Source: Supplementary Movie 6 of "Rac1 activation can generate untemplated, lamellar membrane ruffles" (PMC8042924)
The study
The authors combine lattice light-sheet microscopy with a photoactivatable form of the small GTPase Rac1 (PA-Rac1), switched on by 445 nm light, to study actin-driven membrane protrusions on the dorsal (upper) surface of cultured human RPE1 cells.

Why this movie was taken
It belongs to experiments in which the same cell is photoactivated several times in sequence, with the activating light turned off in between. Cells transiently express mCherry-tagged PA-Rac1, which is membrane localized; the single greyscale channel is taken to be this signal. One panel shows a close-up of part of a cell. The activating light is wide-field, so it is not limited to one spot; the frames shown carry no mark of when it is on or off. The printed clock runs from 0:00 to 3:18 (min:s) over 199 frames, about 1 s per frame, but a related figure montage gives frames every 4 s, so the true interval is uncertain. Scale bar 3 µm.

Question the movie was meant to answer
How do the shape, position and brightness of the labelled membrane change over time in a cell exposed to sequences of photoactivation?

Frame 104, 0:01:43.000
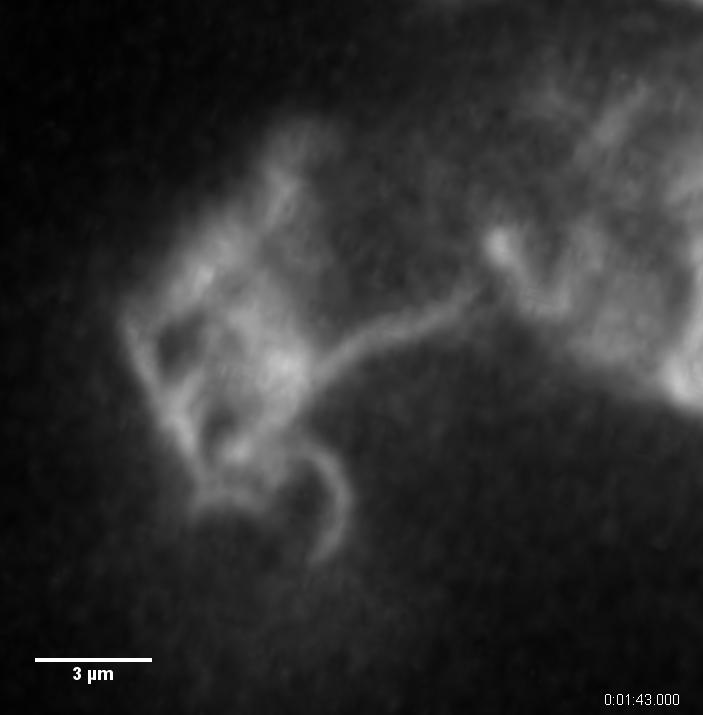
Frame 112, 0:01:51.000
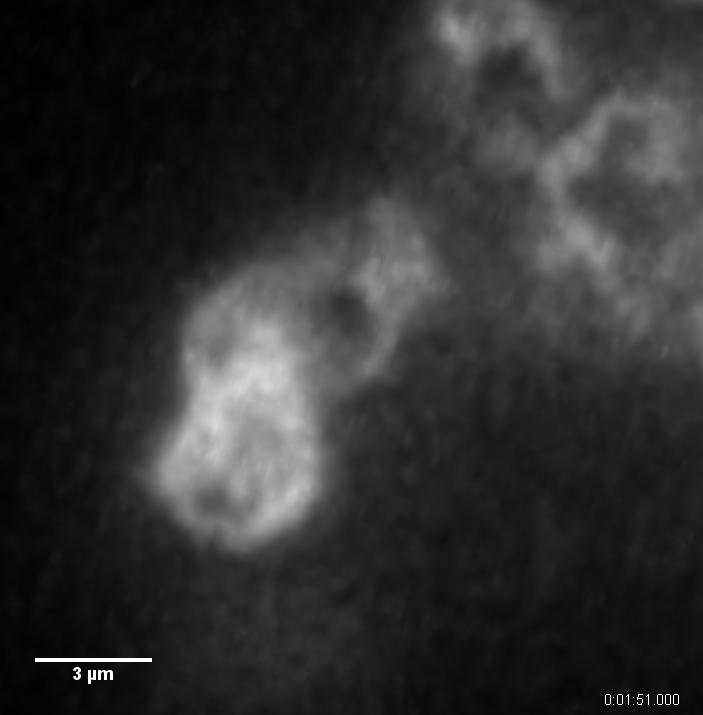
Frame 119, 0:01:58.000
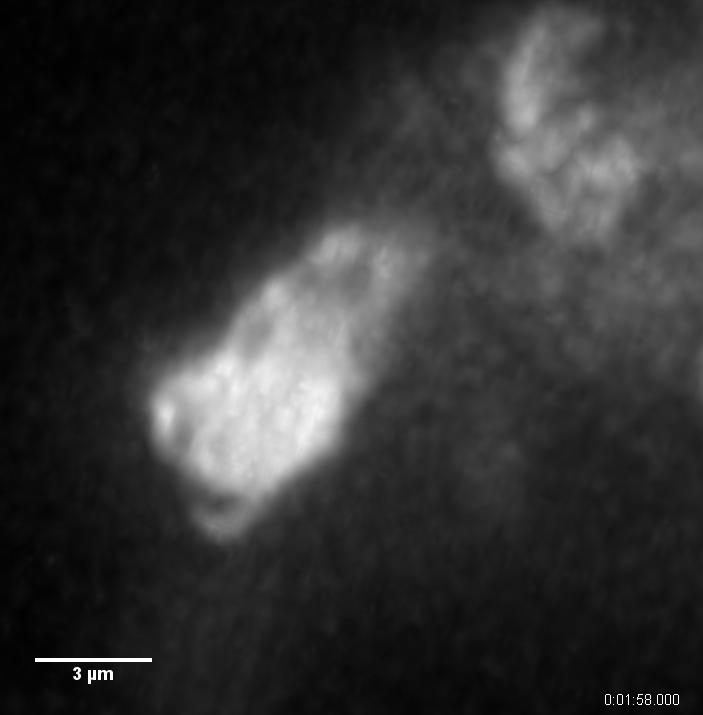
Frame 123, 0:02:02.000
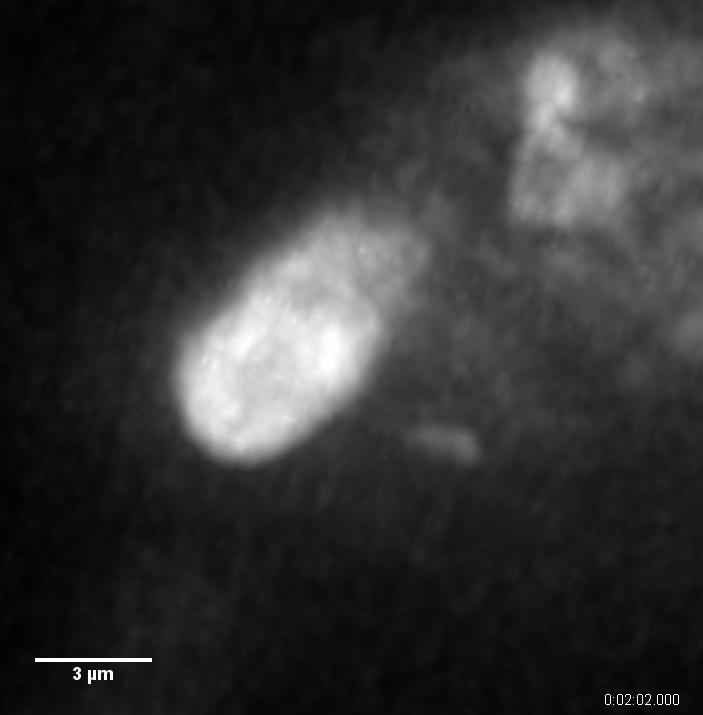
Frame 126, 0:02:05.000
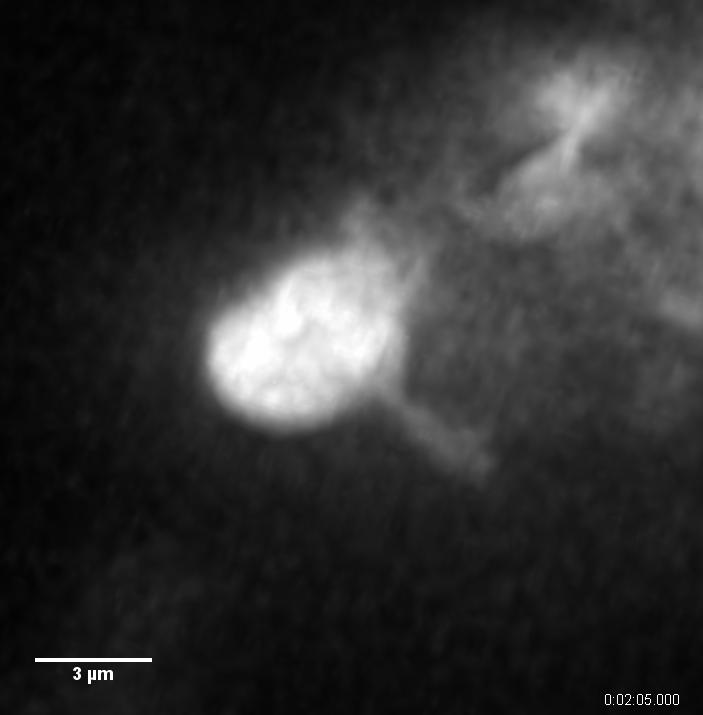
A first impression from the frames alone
An extended sheet network collapses into one dense rounded body instead of flattening back into the surface. Seen: the mesh at 104 becomes a lobe (112), an oval (123) and a bright body about 4 µm across (131-151), which stays distinct while thin sheets around it come and go. Established: loss of Rac1 activity usually lets ruffles fold back and dissolve into the surface. Inference: the sheets may stay stuck together or bundled, held by crosslinked actin, myosin or curvature-binding proteins, and form a metastable membrane store. The body could also be a pillar of bundled sheets seen end-on, so its brightness would report height. The background does not predict an end state this smooth and long-lived.

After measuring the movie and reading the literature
Ruffles crumple into a dense ball, already reported
In one cell, a net of membrane sheets crumpled into one bright ball about 4 µm wide around the time the Rac1-activating light was off and later shrank as new sheets spread, and the source paper already reports, plots and films this same event.

Rac1 drives actin-filled sheets up from the top of the cell. In this movie an open net of such sheets crumples into one compact body. This is one large event in one cell. What holds the body together was not tested: no actin, myosin or membrane dye was imaged in it, and no inhibitor was used.

The first reader saw the event correctly. The net is open at frames 98-104, a lobe at 110-114, an oval at 120-123 and rounded at 126-152. Over 131-151 its diameter is 3.89 ± 0.14 µm. Solidity rises from 0.58 to 0.97 between frames 101 and 121. Saturation and repeated frames do not account for it.

Is it only a pillar seen from above? Movie 4 shows what appears to be the same event from the side. It is first an inclined column, with axis ratio 1.4-2.0 at frames 45-51, then round, 1.06-1.16 at 53-63, then a bar. So it does become a ball. A hidden cavity cannot be excluded from projections. Two of five other movies show this body but both are the same cell; the other three show folding, rings or flattening in sampled frames. Movie 5 has smaller compact spots in the same cell, origin not traced.

Several measurements narrow the reading. Regional signal rises about 16% from 101 to 121 here and about 33% in a Movie 4 region, so packing alone is not proven. The bright area begins to fall at frame 121, before the light-on mark of Fig. 2c, and ends at 2.8 µm² at 196. It is therefore not a lasting end state. Regional signal falls to frame 161 before it rises, which speaks against a simple hand-over of membrane to new sheets.

The source paper already reports it. After the third light pulse, folds collapsed "onto very bright compact structures owing to actomyosin contractility", and re-activation caused unfurling with rotation. Fig. 2a-d shows this very body with a light-off bar over the collapse. Contractility is the authors' inference; MyoIIA was not enriched in ruffles, and the body was not assayed. Light labels and times disagree among Fig. 2c, Fig. 2d and Movie 5.

The nearest other paper opened describes cup collapse into tubules after PA-Rac1 deactivation in macrophages. What is left as new is measurement only, so interest is low.

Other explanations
End-on pillar or focus effect: true in part early, since the side view is a column of ratio 1.4-2.0 (Movie 4 frames 45-51), but ratio 1.06-1.16 at 53-63 excludes a tall pillar for the round stage; 0.04 as the full account. Closed vesicle or macropinosome: no bright rim in the projected radial profile, but a projection can hide a cavity; looks filled in Movie 4; 0.05. Bleb or PA-Rac1 aggregate, or extra label recruited: it forms visibly from sheets, but the 16-33% rise leaves room for recruitment and no membrane dye exists; 0.05. Display rescaling: background stays low and other structures do not brighten in step; 0.01.

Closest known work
PMC8042924 (source, opened): the same event and explanation; left as new is only my measurement of area, shape, regional signal and decay, and the label conflicts. PMC8203412 (passages opened) is the nearest other paper: PA-Rac1 macrophages, light off, many macropinocytic cups collapse and turn into Rab10 tubules; same trigger, no dense dorsal ball. PMC8355319 (passages opened): ruffles recede, and spherical forms under PI3K inhibition collapse back into the surface; different end state. PMC11006906 (passages opened): RAB10 tubular reservoirs feed ruffles; not crumpled ruffles. PMC4029798 (abstract opening only): reversible lamellipodial motility with PA-Rac1.

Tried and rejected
Pillar or focus effect as the whole cause; display rescaling, saturation, repeated frames; strict signal conservation (fails: 16-33% rise); independent repeat in Movies 8, 9, 10 (none seen in sampled frames); reading the laser label by pixel width in Movie 5 (measurement failed, no label detected; labels read by eye instead); true frame interval (hand matches to Fig. 2c and 2d give about 2.6 and 4-4.5 s per frame, so no durations in seconds are claimed).

